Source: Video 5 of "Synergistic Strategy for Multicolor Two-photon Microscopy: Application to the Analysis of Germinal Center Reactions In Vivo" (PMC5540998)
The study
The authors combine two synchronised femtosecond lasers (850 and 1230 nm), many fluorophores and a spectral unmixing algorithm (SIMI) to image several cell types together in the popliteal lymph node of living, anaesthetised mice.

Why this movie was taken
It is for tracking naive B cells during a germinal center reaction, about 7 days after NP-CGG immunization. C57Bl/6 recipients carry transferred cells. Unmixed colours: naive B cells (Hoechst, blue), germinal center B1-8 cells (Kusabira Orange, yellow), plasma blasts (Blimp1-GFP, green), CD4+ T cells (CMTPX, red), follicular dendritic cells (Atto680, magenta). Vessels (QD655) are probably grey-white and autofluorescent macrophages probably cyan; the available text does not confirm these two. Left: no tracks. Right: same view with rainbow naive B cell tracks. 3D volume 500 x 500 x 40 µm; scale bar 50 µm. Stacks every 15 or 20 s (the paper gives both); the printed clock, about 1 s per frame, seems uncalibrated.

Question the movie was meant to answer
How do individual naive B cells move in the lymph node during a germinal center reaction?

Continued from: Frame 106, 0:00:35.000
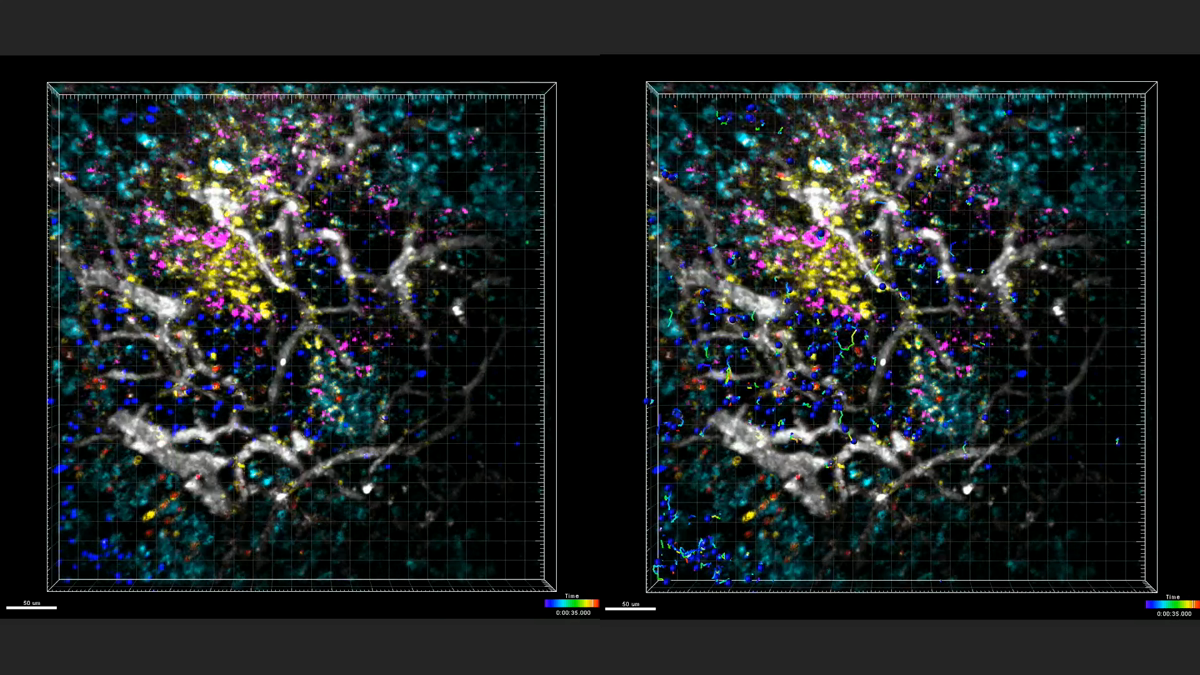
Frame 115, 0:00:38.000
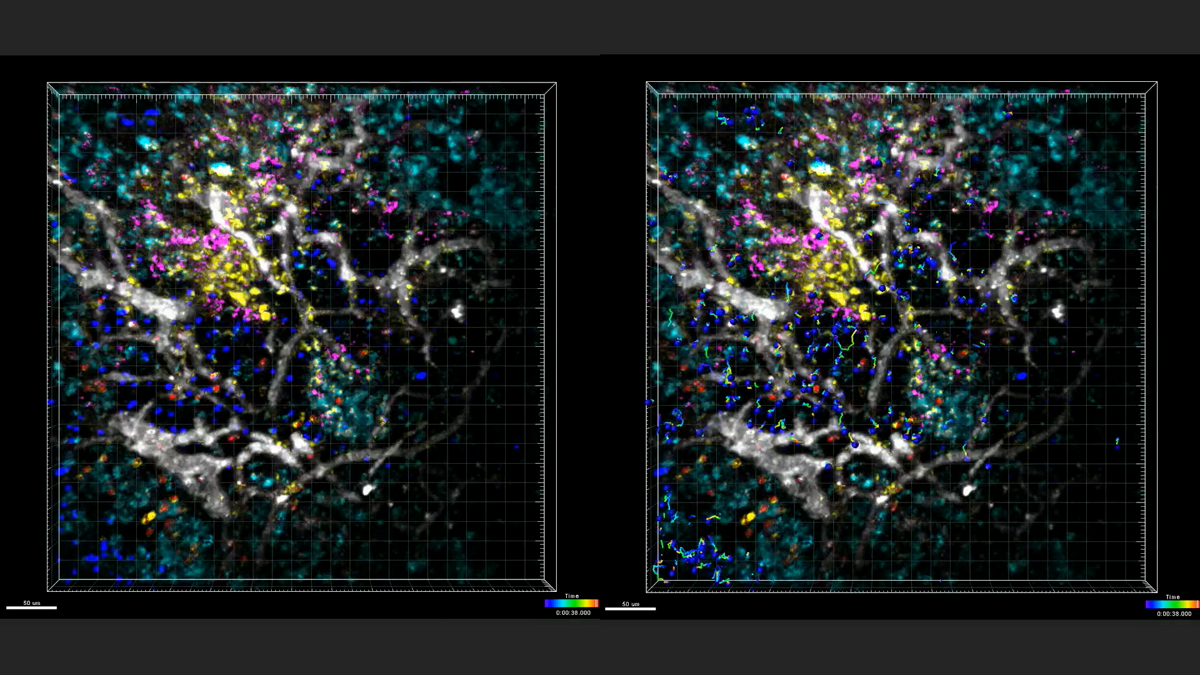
The CD4+ T cell keeps crawling through the naive B cells, moving about 10 µm away from the B1-8 cluster over three stacks (45–60 s if each clock second is one stack). It passes several Hoechst-labelled cells without stopping, which fits continued scanning rather than cognate help. Another CD4+ T cell, lower among the branching vessels, stays in place, so both behaviours coexist here. The naive B cells themselves shift by a median of about 1.3 µm below the germinal center and 2 µm in the edge group, with no shared heading.

The naive B cell tracked in the brightest Atto680 patch also stays. This favours a real cell held among follicular dendritic processes over fleeting overlap, although its depth remains uncertain.

Vessels and naive B cells slide together by nearly 3 µm, another whole-tissue movement that should not be read as migration. The compact bright spot on the vessel below the cluster is gone by the next stack. A tracer-laden cell or aggregate passing with the blood would fit better than one stuck to the wall. The B1-8 cluster and Atto680 network otherwise hold their arrangement.

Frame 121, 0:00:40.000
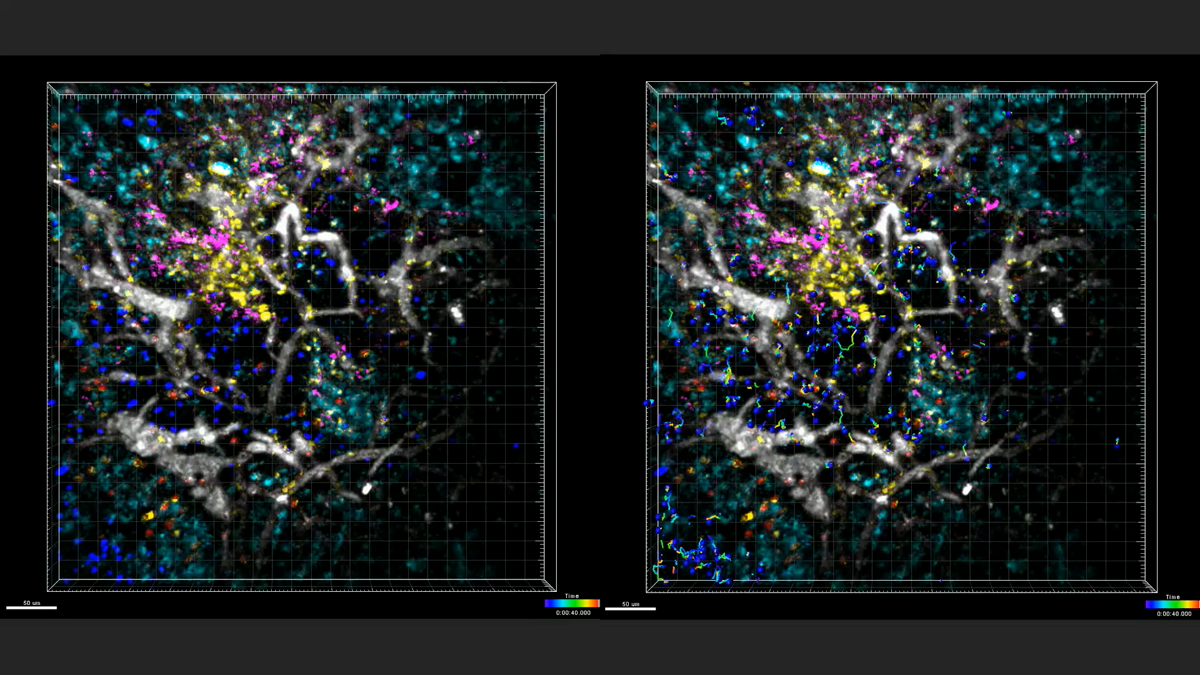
The naive B cells remain almost still. Over about two stacks (30–40 s if each clock second is one stack), Hoechst-labelled cells below the germinal center and inside the looped vessel shift by a median of about 1 µm, still without a shared heading or clear entry into the B1-8 cluster.

The CD4+ T cell crawling through them advances only about 5 µm and dims, though it stays visible. It is probably slipping toward the edge of the imaged depth rather than disappearing.

A gap in the brightest Atto680 patch becomes less distinct in the last stack, but the naive B cell tracked there remains marked in place. The changed outline therefore says more about which plane is in view than about the cell leaving.

The vessel bordering the cluster dims in the last stack, while the loop beside it brightens and joins the cross-branch. This again fits depth drift better than rerouted flow, and the B1-8 cells along that border appear uncovered rather than newly arrived.

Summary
At day 7 of the response, B1-8 germinal center cells (Kusabira Orange) form a compact cluster beside the Atto680-labelled follicular dendritic network. From 0:00 to 0:40 both stay in place. If each clock second is one stack, this covers roughly 10–14 minutes.

Hoechst-labelled naive B cells lie mostly outside the cluster, between vessels, with a separate group near the volume's edge. After tissue shift is removed, cells below the cluster move a median of only about 1.7 µm in five stacks, a quarter of a cell width, throughout. The edge group moves more, about 4 µm in the first half and just over 2 µm in the second. Neither group shares a heading. Naive follicular B cells elsewhere average nearly 8 µm/min while scanning dendritic stroma for antigen (PMC9627044), so most here are slow.

A CD4+ T cell (CMTPX) behaves differently. It runs along the vessel outside the cluster (0:00–0:05), waits, sets off again (0:17–0:21), pauses below the cluster's tip (0:24–0:30), then crawls on among the naive B cells. Its runs reach 14–19 µm/min. Plasmablasts are not obvious. Vessels and network brighten and fade, and the whole tissue jumps by nearly 3 µm at 0:21 and again at 0:36–0:38, which fits tissue movement better than remodelling or altered blood flow.

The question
Naive B cells move individually, along short, unaligned paths, rather than streaming toward the germinal center. Most barely leave their place. The movie answers the question partly. Differences between cells are clear: one B cell below the cluster runs a winding path of about 35 µm between 0:17 and 0:31, near the published speed, while its neighbours stay put.

No entry into the B1-8 cluster is clear, but a 40 µm projection cannot establish exclusion. Absolute speeds depend on the uncalibrated clock and miss movement in depth.

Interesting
First, one naive B cell is tracked over the brightest Atto680 patch from 0:00 to 0:40, staying within about 10 µm. The unprocessed version of the same recording shows Hoechst-like signal there too. It may be held among follicular dendritic processes. Confidence is moderate that a labelled cell persists there, and low that it is inside the network, because depth overlap or an engulfed cell would look similar. Single-plane, drift-corrected sections with 3D distance to Atto680 would test it.

Second, the edge group differs from the cells below the cluster in two ways: it moves two to three times further early on, and in the unprocessed recording its emission has a lower green-to-blue ratio (about 0.40 against 0.66). It could lie in another follicle, at another depth, or include a different labelled population. Its slowing could be real or reflect imaging stress. Confidence is high in the difference and low in the cause. Single-colour controls, a wider volume with CXCL13 and stromal staining, and repeated imaging at lower power would separate these.

Third, the running B cell ends beside the CD4+ T cell at 0:31, and the T cell leaves within a few stacks. This may be a brief scanning encounter or chance. Confidence is low from one pair. Contact times in 3D, compared with randomised tracks, would test it.

Fourth, Kusabira Orange and Atto680 signals persist along the macrophage-rich patch, away from the main cluster. They could mark a small second germinal center or material taken up by macrophages. Confidence is moderate that the signals persist and low about their origin. Spectral controls without B1-8 transfer or Atto680, plus staining for CD35, GL7 and CD169, would separate these.

